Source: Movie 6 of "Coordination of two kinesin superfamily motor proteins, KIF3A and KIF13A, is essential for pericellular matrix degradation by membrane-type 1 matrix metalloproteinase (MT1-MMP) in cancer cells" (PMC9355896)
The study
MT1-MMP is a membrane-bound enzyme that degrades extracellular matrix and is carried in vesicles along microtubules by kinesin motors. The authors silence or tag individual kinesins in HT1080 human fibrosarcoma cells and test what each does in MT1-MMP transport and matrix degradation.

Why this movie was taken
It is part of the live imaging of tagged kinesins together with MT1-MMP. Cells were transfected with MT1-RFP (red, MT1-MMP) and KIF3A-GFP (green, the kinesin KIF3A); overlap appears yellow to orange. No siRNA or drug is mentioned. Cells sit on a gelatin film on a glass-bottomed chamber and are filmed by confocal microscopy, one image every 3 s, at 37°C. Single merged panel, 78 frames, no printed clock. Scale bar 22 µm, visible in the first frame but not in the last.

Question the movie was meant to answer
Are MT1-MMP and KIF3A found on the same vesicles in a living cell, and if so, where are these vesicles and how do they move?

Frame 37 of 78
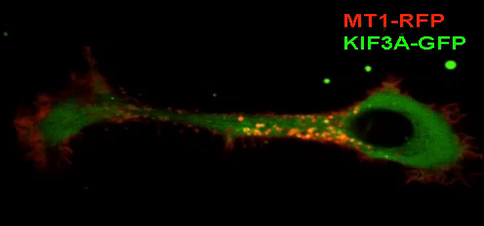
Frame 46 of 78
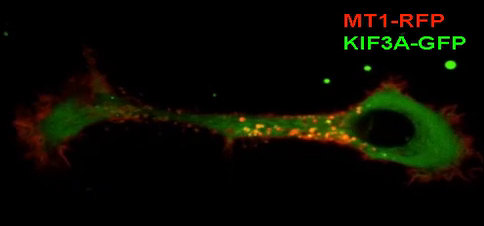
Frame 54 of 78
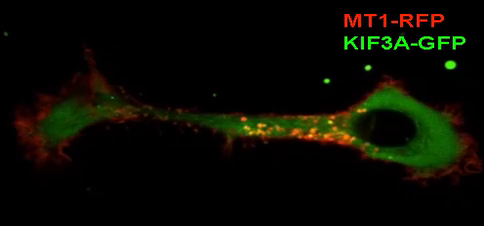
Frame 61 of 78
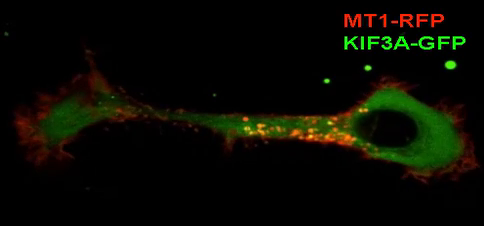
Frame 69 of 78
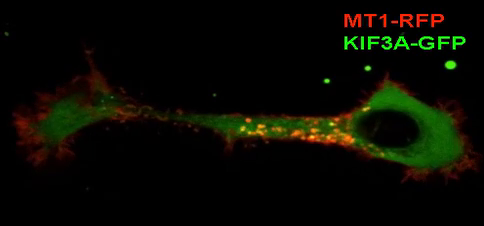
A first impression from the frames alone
The neck loses KIF3A while the tip stays filled, and its MT1-MMP-bearing threads become wavy instead of taut. Seen: KIF3A signal runs continuously through the neck at the start, weakens from about frame 34-40 and is very faint by frames 60-78. The tip beyond it keeps its KIF3A-filled cytoplasm. MT1-MMP in the neck then outlines curved threads. Notes: the nucleus and inner store move nearly 2 um away from the tip over the movie. Inference: a neck simply stretched by that movement should carry straight threads, so the waviness argues against plain stretching. The neck may be emptying and its membrane going slack, which could isolate the tip as a separate cytoplasmic compartment, or tubular carriers may be buckling. Rising out of focus is the main ordinary alternative. If the neck really closes, delivery from the store to the tip would be blocked, which could help explain why no store-to-tip run was traced.

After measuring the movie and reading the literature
Cell's narrow bridge fades but stays connected
In one cancer cell, the narrow bridge between the cell body and its spread tip loses about half its green cytoplasmic signal in the imaged plane over about four minutes; whether it thins or lifts out of the plane cannot be told, and it is not seen to close.

This rests on one neck in one cell. The tests that would settle it, a z-stack, tip photobleaching and an inert volume dye, cannot be run on the movie.

The cell has a nucleated body, a vesicle-rich stem, a narrow neck and a spread tip. KIF3A-GFP is mostly diffuse, so in the neck it probably reports how much cytoplasm lies in the optical section (inference).

The neck does lose this signal. Integrated green falls to 0.53 of its start, while the tip stays at 0.97, the stem at 0.89 and the body at 0.93. A debris spot keeps its place and brightness, and tip and store stay sharp, so whole-field drift, focus loss and bleaching do not explain it. The reported timing is wrong: the fall begins at the start, reaches 25% by frames 30-36 and slows near frame 39. Red falls too, by 20%. Faint green still crosses the thinnest point at the end, part of which may be bleed-through.

Several measurements go against simple narrowing. Half-maximum width falls only 15%, while peak brightness halves. Green near x 190-210 dips and partly recovers. Signal around three spots beside the neck declines. These fit lifting or loss of height at least as well as a closing waist.

Taut-to-wavy is not confirmed in MT1-MMP. The green ridge becomes more curved, but the red ridge has no dependable trend and was already curved. Two patches that make up the late curve were present at the start; a link between them appears around frames 54-59. Fading cytoplasm uncovering existing membrane is the simplest reading. The neck's flanks do not measurably separate; the 1 um shift is in the store, which weakens the argument that waviness excludes stretching.

Movie 5 is the only comparable movie of five opened. Its body withdraws, its process dims and boluses collect at the body end, but the dimming comes and goes with red in parallel. Sustained loss and wavy threads therefore repeat in 0 of 1. The other four have no comparable neck.

The paper uses this cell only for perinuclear vesicles, and the supplements are silent on the neck. The nearest paper opened concerns low membrane tension in rear retraction; beading and cell fragmentation are also known elsewhere.

Conclusion: a real local loss of in-plane neck signal, most likely thinning or lifting in a withdrawing cell, and ordinary. An isolated tip, slack membrane and blocked delivery are not shown.

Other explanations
1. Local lifting out of the section: about 0.40 as main cause. For: peak dimming exceeds narrowing; x 190-210 partly recovers; in Movie 5 x 520-620 green goes 0.48, 1.23, 0.44, 0.91 with red 0.74, 1.02, 0.73, 0.93. Against: debris, tip and store stay sharp, which excludes only a whole-field focus shift. Needs z: not available.
2. Closure isolating the tip: about 0.03. For: thinnest point loses half its peak green. Against: signal never reaches background. Tip content unchanged is expected whether open or closed. Needs photobleaching: not available.
3. Slack membrane or buckling carriers: about 0.07. For: green ridge more curved, link appears at about frames 54-59. Against: red shows no trend, patches pre-exist, flanks do not approach.
4. Pearling as a contributor: about 0.1. For: ring-like outline near x 148 in frames 63-71; boluses in Movie 5 frame 36. Against: no regular bead train.
5. Bleaching, drift, global defocus, repeated frames: rejected; bleaching accounts for at most about 7% of starting signal.
6. KIF3A-specific departure: about 0.05. Against: red falls too; no inert GFP control exists.

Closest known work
Nearest opened: PMC6863396 (passages): fast cells in 3D matrix or on rigidity gradients have low membrane tension at the rear, which drives retraction. Same: a withdrawing cell and the idea of slack rear membrane. Differs: A2780 and other cells, tension measured, no neck losing cytosolic signal. What is left as new: only one unexplained example of a neck dimming in this cell and reporter; no new principle.
PMC7018976 (passages): theory of beaded membrane nanotubes. Same: beading. Differs: thin tubes, no cytosol emptying.
PMC10723291 (passages): C. elegans distal tip cell fragments when the Rac pathway is lost. Same: a cell splitting off an active piece. Differs: mutant in vivo, real fragmentation; none is shown here.
PMC11900186 (not opened, abstract opening): tension starts migrasomes on retraction fibres. Differs: smaller structures, and tension rather than slackness.
PMC9786993, PMC11473597 (not opened): migrasome reviews; resemblance only.
No exact match in 8 searches of openly licensed papers, which cover titles and abstracts only.

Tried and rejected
Global drift or defocus: rejected by debris spot, tip and store sharpness. Bleaching: 7% in the body. Onset at frame 34-40: rejected by piecewise fit. Complete closure: not seen. Red waviness by ridge tracker: unstable, no evidence either way; red column-centroid scatter flat, 1.58 to 1.58 px. Cell-body registration unstable, so 'nearly 2 um' for the nucleus was not verified; store moved about 1 um. Fixed-threshold narrowing downgraded after the half-maximum width. Movie 5 carries a drawn circle around frames 8-14, so values there are ignored in the inner strip; it has near-duplicate frame pairs (differences 0.05, 0.18, 0.09) and no clock, so no rates were taken. mmc4 arms carry tubular KIF13A-GFP, not a fill, so are no control.

